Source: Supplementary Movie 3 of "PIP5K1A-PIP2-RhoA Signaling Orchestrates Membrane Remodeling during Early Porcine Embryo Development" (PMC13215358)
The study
The authors knock down, overexpress and mutate PIP5K1A, an enzyme that makes the lipid PIP2 from PI4P, in pig oocytes and parthenogenetically activated embryos, and follow membrane lipids, actin and cleavage.

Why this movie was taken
It is part of the overexpression tests, with controls. Live fluorescence imaging; each row shows green, red (orange-looking) and merge. PH-PLCD1 reports PIP2, PH-PLEKHA3 reports PI4P, and PIP5K1A-mCherry is the introduced enzyme. Panel A: PIP2 probe with PIP5K1A (a, MII oocyte and embryo; b, stage not labelled). B: control without introduced PIP5K1A, PIP2 probe (green) with PI4P probe (red); a, MII oocyte and embryo, interphase; b, during cytokinesis. C: PI4P probe (green) with PIP5K1A, MII oocyte and embryo. D: PIP2 probe with excess PIP5K1A. Legend letters do not fully match the panel labels; the labels are followed here. Slice 1 is probably the centre and slice 2 the top. Scale bar 25 µm. Each panel has its own clock (minutes:seconds); they do not run together.

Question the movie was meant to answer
Does extra PIP5K1A change where PIP2 and PI4P probes are and how they move, and does the cell's shape change?

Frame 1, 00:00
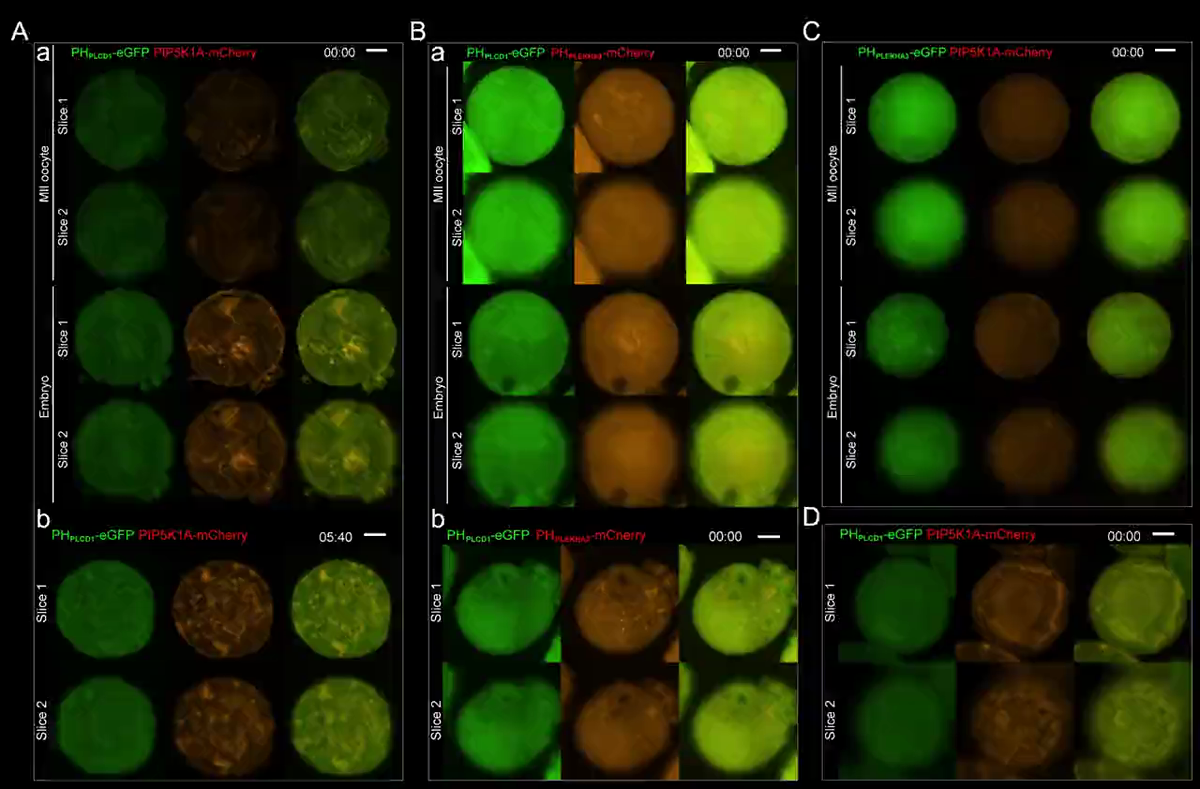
Pig eggs arrested at metaphase II, and embryos started without sperm, share a large yolky cytoplasm bounded by a plasma membrane over an actin cortex. PIP5K1A phosphorylates PI4P to PIP2; in other cells PIP2 concentrates at the plasma membrane and recruits proteins that anchor and assemble actin, while PI4P sits mainly on Golgi and plasma membranes. The experiment asks whether extra enzyme shifts this balance, redistributing both lipids and deforming the cortex.

Without added enzyme, the control oocyte and interphase embryo are round and smooth, with the PIP2 probe mostly spread through the cytoplasm and the PI4P probe brighter in an internal zone whose fine structure is not resolved in this opening frame. The control in cytokinesis is less regular and carries PI4P-probe puncta, probably membrane compartments.

In the PIP2-probe sets, PIP5K1A is already on structures: faint internal patches in the oocyte, the rim and internal patches in the embryo, which has small round fragments beside it, and scattered patches in the unstaged cell. With excess enzyme, it forms a band inside the cell edge and patches in the upper slice, perhaps infolded or internal membrane. The PIP2 probe is dim and largely diffuse there, so local PIP2 enrichment is unproven. The PI4P-probe cells stay smooth, but their PIP5K1A signal is weak and diffuse, possibly reflecting lower expression.

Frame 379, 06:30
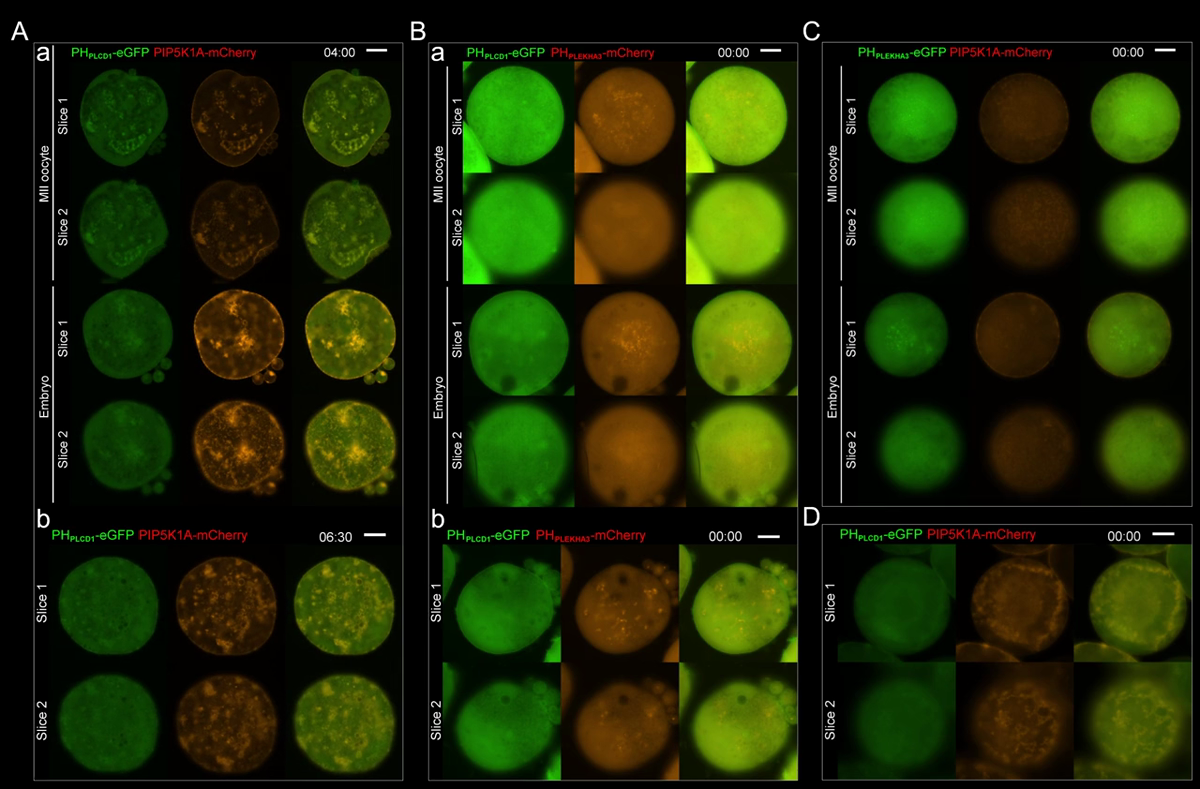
The MII oocyte with added PIP5K1A carries the PIP2 probe on the same internal compartments as the enzyme, which is therefore probably making PIP2 on internal membranes. The crescent of vesicle-like compartments near its tapered end, and the patches elsewhere, are already present by 01:00 and keep their places; over the next three minutes both signals on them gain contrast, only partly because the picture sharpens. The embryo argues against simple signal bleed-through: its enzyme patches are nearly twice as strong, yet its PIP2 probe stays mostly diffuse, with only weak patches at enzyme sites.

Both cells also shrink, losing about 11–13% of their projected area between 01:00 and 04:00, and the oocyte keeps a notched, tapered outline. Cortical contraction through PIP2-driven actin remodelling could do this, but so could water loss, and actin is not labelled. The oocyte's upper slice turns angular only in the last ten-second step while its central slice hardly changes, so a shift of focus or outside pressure is as likely there as active deformation. The embryo's enzyme-rich rim and clusters persist.

The unstaged cell, 50 seconds on, keeps its scattered enzyme patches. The other panels are still at time zero, so their sharper detail is better image quality.

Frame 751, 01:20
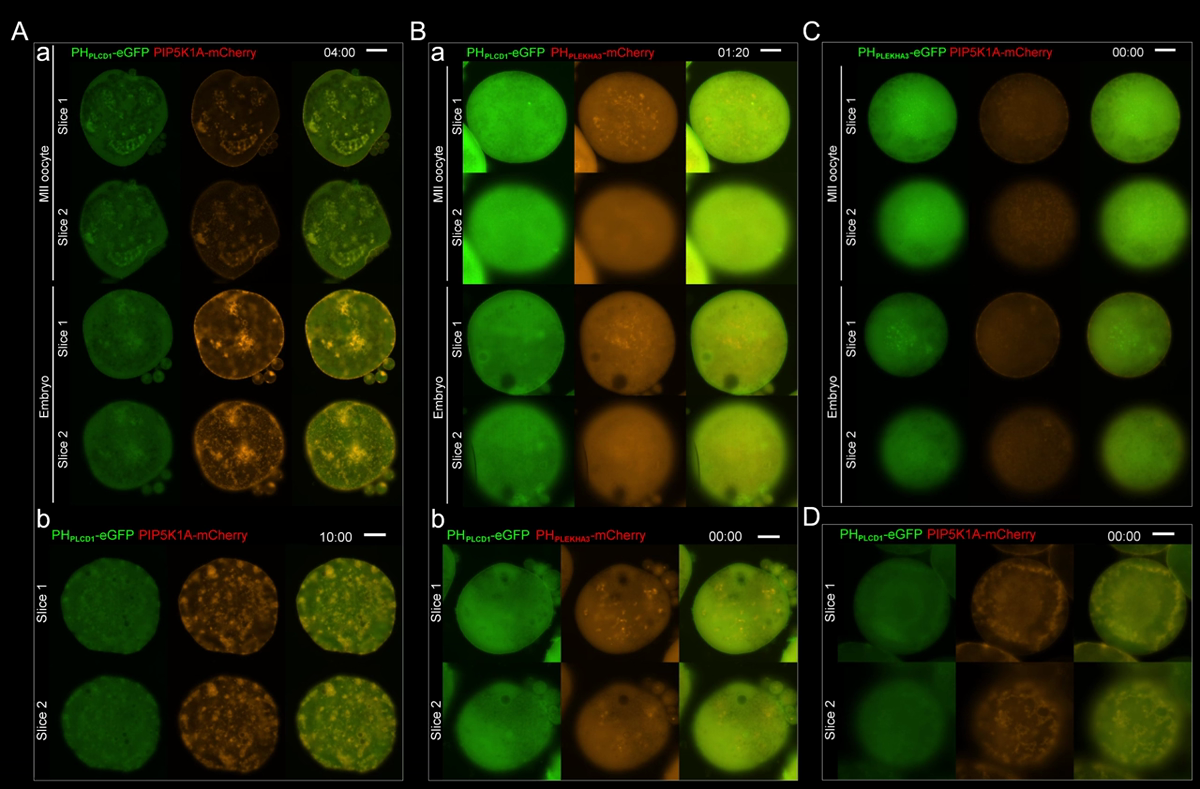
The control cells rearrange without added PIP5K1A, so movement alone cannot be credited to the enzyme. In the control MII oocyte, PI4P-probe puncta spread from a loose upper cluster across the central slice, probably as PI4P-bearing compartments drift in the cytoplasm or through the focal plane. The PIP2 probe stays mostly diffuse, without the crescent or large patches of the enzyme-expressing oocyte. The control oocyte also flattens slightly, which weakens shape change by itself as evidence for PIP2-driven cortical remodelling. In the control embryo, the PI4P-probe cluster loosens and a round compartment faintly rimmed by the PIP2 probe comes into view near the edge, perhaps a vacuole. Its timing is uncertain because it appears before the panel clock advances.

Over 3.5 minutes, the unstaged cell with PIP5K1A gains finer, more widespread enzyme patches, some near its edge, and its outline becomes more angular. Its PIP2 probe remains largely diffuse, so the enzyme's position still does not prove local PIP2 production.

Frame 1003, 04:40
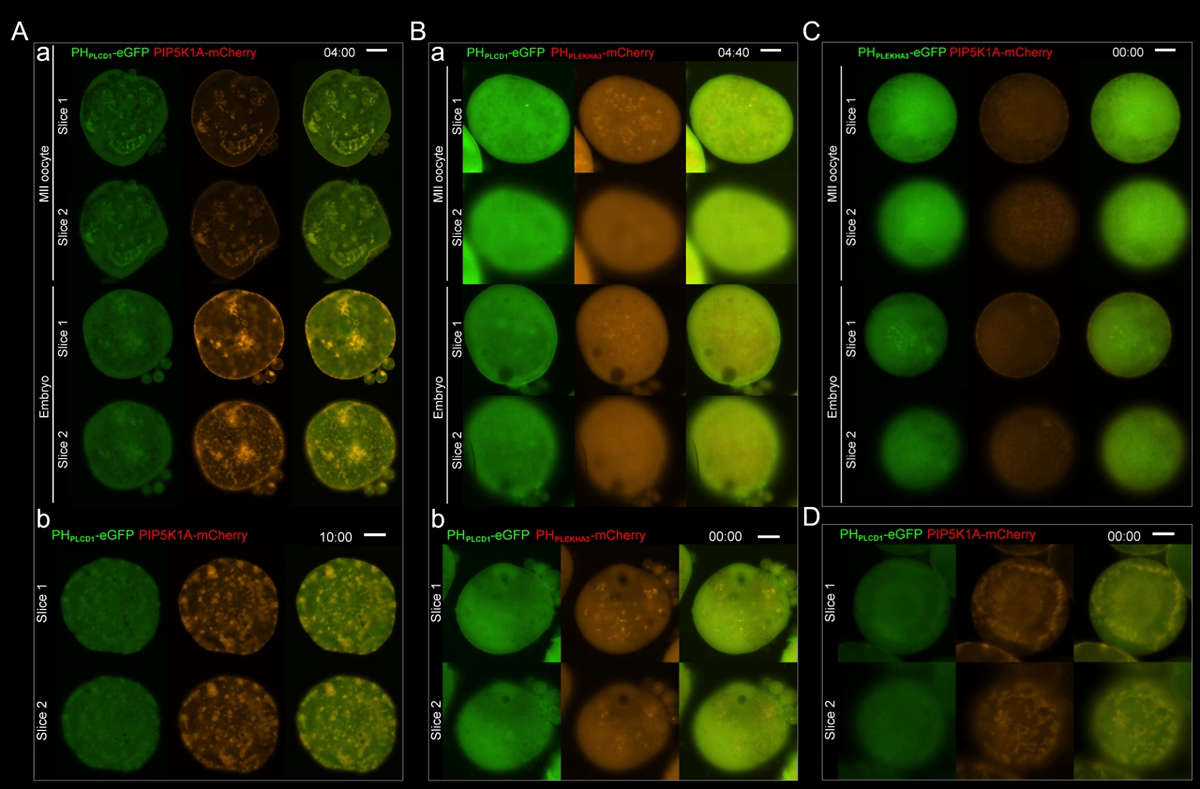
The control cells keep deforming without introduced PIP5K1A, so loss of roundness is not specific to the extra enzyme. Over 3 min 20 s, the MII oocyte steadily becomes an oblique oval with a flattened shoulder, in both slices. The embryo also becomes narrower and lopsided. Uneven cortical tension could drive this, but a neighbour beside the oocyte, mechanical pressure or slow rotation could also contribute; actin is unlabelled.

The lipid probes do not reorganise to match. In the oocyte, PI4P-probe puncta persist and shift modestly, while the PIP2 probe stays largely diffuse and forms no large patches. The embryo's PI4P-probe cluster becomes weaker and more dispersed, through drift, defocus or probe release. Its vacuole-like compartment persists, but its PIP2-probe rim fades. Meanwhile the PIP2 probe brightens along the embryo's edge beside the larger dark inclusion, perhaps local membrane enrichment or folding, though overlapping fragments there leave this open. The enzyme-expressing oocyte's internal PIP2-probe structures therefore remain the more distinctive difference.

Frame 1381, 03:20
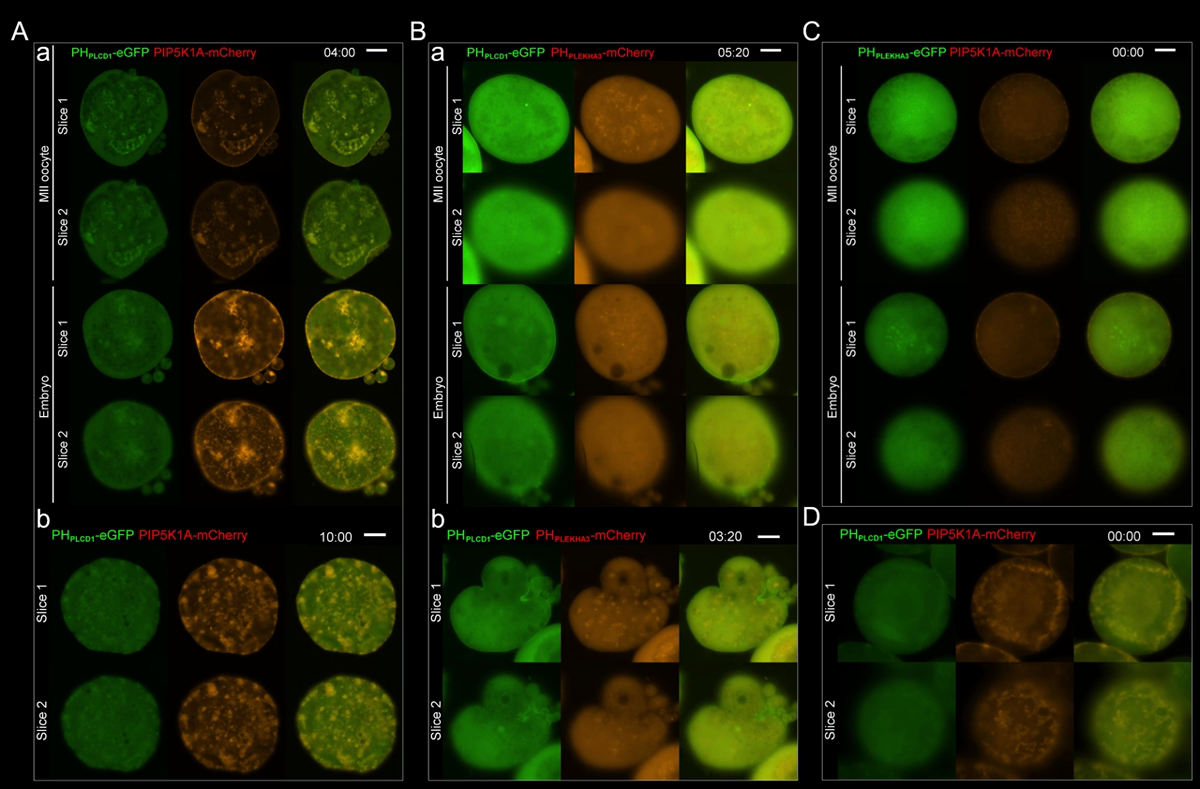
The control embryo labelled as in cytokinesis now pinches itself into two very unequal parts without introduced PIP5K1A. Its shoulder flattens by 00:40, clefts clearly ingress by 01:20, and by 03:20 a deep constriction sets off a small lobe containing the round dark compartment. A contractile actomyosin ring would explain this, but actin and DNA are unlabelled, so unequal cleavage cannot be separated from fragmentation or a large bulge; a neighbour also comes to press close.

As the cleft deepens, the PIP2 probe brightens in short streaks on the side next to the surface fragments. In other cells PIP2 gathers at the furrow and anchors the ring, so this may be local enrichment, but folded or stacked membranes could look the same, and the opposite cleft shows no comparable streak. PI4P-probe puncta stay mostly in the large lobe rather than gathering at the cleft.

The control oocyte and interphase embryo barely change by 05:20.

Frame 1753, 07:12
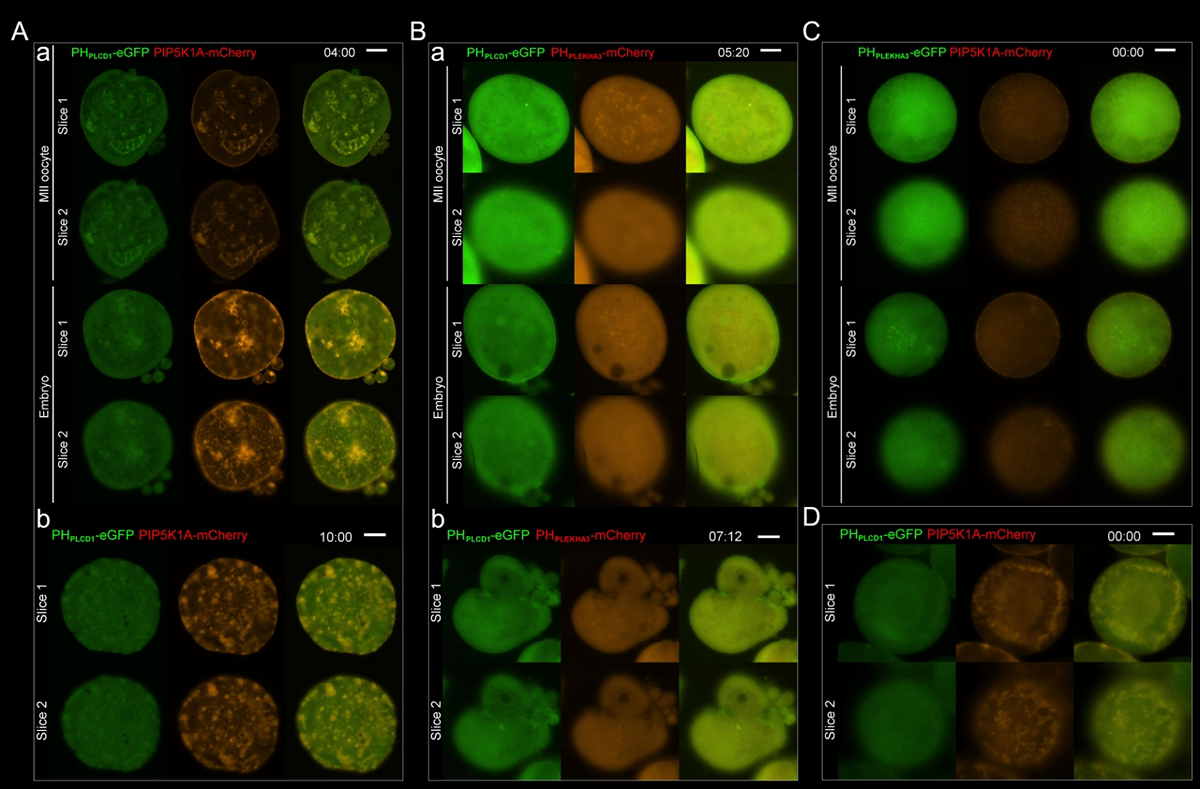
The control embryo holds its unequal constriction without visibly completing separation: from 03:20 to 07:12 the neck stays roughly 35–40 µm wide, with the round dark compartment still in the small lobe. The large lobe becomes more angular and the adjoining fragments spread apart. The neighbour withdraws while the cleft persists, so its pressure is not needed to maintain the constriction. Cortical tension could hold it, but arrested or slow cleavage cannot be distinguished from fragmentation.

The PIP2 probe comes to mark both sides of the neck. On the fragment side its streak lengthens along the opening cleft until about 05:00, then breaks into dots and weakens. From about 04:00 a new bright spot appears at the tip of the opposite cleft and lasts, a little dimmer, to 07:12. Two marked tips fit PIP2 gathering at an ingressed furrow, as in HeLa cells, where it supports RhoA and myosin there (PMC6726632); the fragments alone cannot explain them, although doubled membrane at a fold could still look brighter.

PI4P-probe puncta fade mainly between 04:00 and 05:20, leaving mostly diffuse signal that has itself dropped by less than a tenth. Bleaching alone is therefore unlikely, but probe release, PI4P turnover and defocus all fit; the fading is not evidence of PI4P-to-PIP2 conversion, since PIP2-probe signal in the cytoplasm does not rise in return.

The other panels' clocks are stopped, so their unchanged cells say nothing about stability.

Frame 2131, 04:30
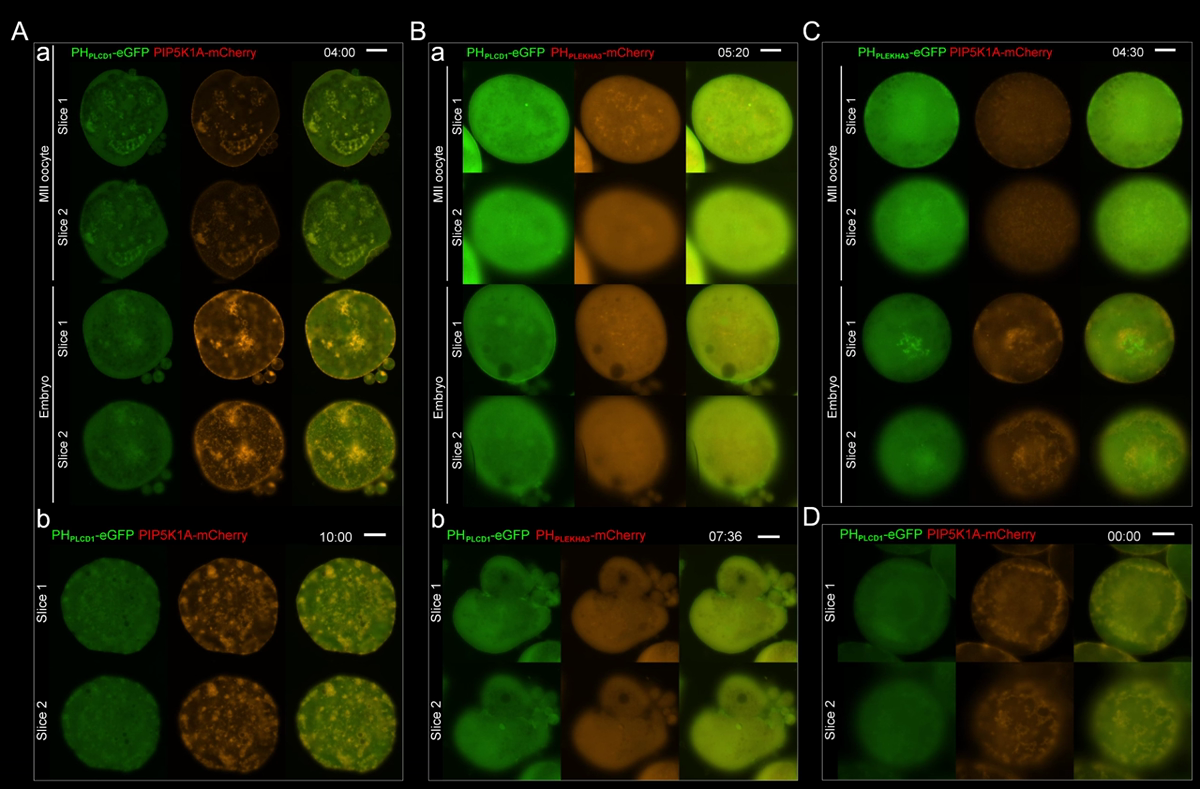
The embryo with added PIP5K1A swells and concentrates the enzyme on membranes while its PI4P-probe compartments remain. Between 00:00 and 04:30 its projected area grows by about 14%, and that of the MII oocyte by about 18%, both staying round; as spheres they would have gained roughly a quarter in volume. Weaker cortical tension with water entry could do this, but so could a dilute medium, and the oocyte swells more although its enzyme stays mostly diffuse.

In the embryo, PIP5K1A starts as a faint rim, becomes uneven edge patches by about 01:50, then gathers in central clusters by about 04:00, with strands near the upper surface. PI4P-probe puncta meanwhile draw into a compact, brighter central cluster. The enzyme surrounds or partly overlaps it, so probable PIP2 synthesis there has not visibly exhausted this pool; resupply could maintain it. PI4P probes of this kind usually need ARF1 as well and favour the trans-Golgi network (PMC6567041), so the cluster is probably Golgi-derived and says little about PI4P at the plasma membrane.

In the oocyte the PI4P probe sharpens along the edge, with small spots like those of the enzyme, perhaps through membrane recruitment or a focus change.

My earlier low-expression reading fits only the embryo's start. New mCherry synthesis and maturation would be too slow for minutes; unless the clock actually reads hours:minutes, recruitment is likelier.

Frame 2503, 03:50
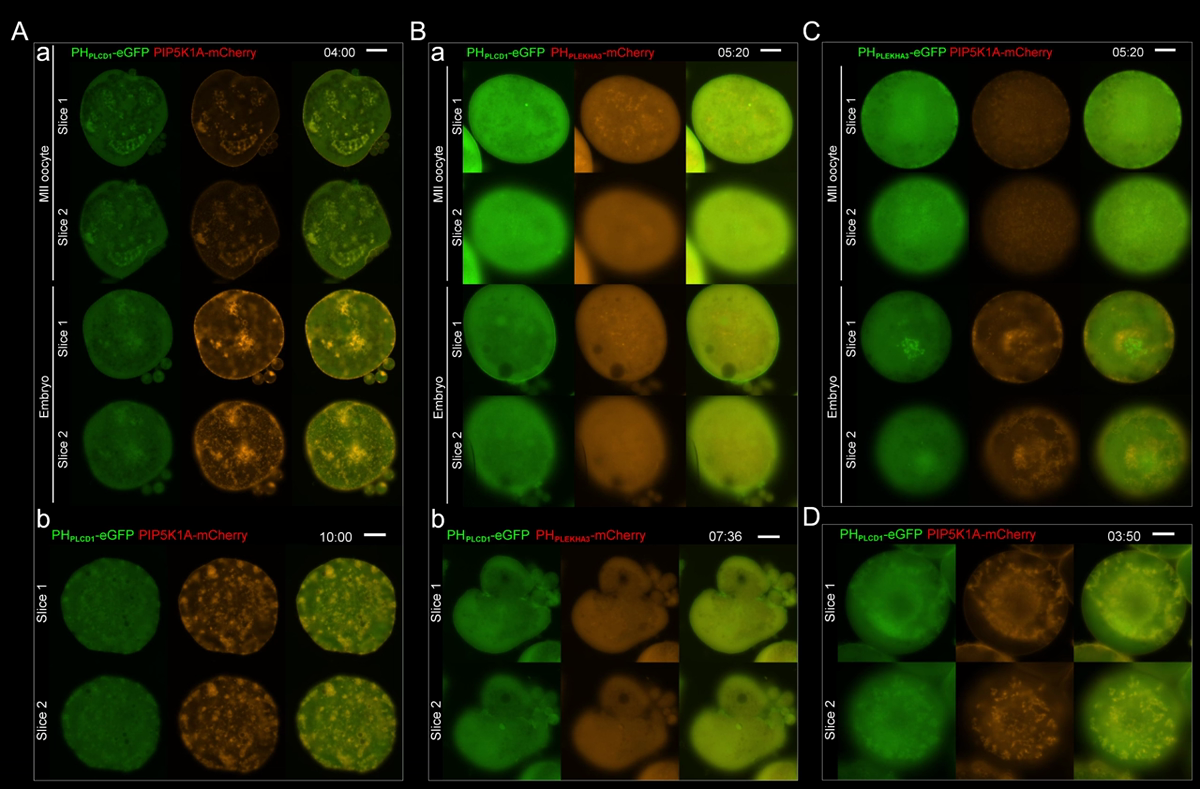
The cell with excess PIP5K1A swells while drawing its enzyme-bearing membranes inward. At 00:00 PIP5K1A lies in a broken band inside the edge and on curved strands near the top. The band breaks up further, and by 03:50 the enzyme sits in compact clusters around a central zone and across the upper slice. The ring of clusters shrinks from about 44 to 38 µm in radius while the cell's diameter grows from about 115 to 123 µm, so the gap between ring and edge nearly doubles. Membrane fragmentation, vesicle clustering or pulling by actomyosin could move the clusters. The cell stays round, but its growth means the high enzyme load coincides with a yielding cortex, through loss of tension or water entry.

The PIP2 probe brightens steadily from the start, by nearly 60%, with a diffuse zone around the centre and upper-slice patches that match the enzyme clusters faintly at first and more strongly by 03:50. These may be local PIP2, but bleed-through is possible. A neighbour brightens about as much, and binding PIP2 should relocate the probe rather than raise its total signal, so probe accumulation (if the clock reads hours:minutes) or imaging changes fit better.

In panel C, the PI4P-probe embryo and oocyte keep swelling to 05:20, and the embryo's central cluster persists beside an enzyme-rich arc, again without visible PI4P depletion.

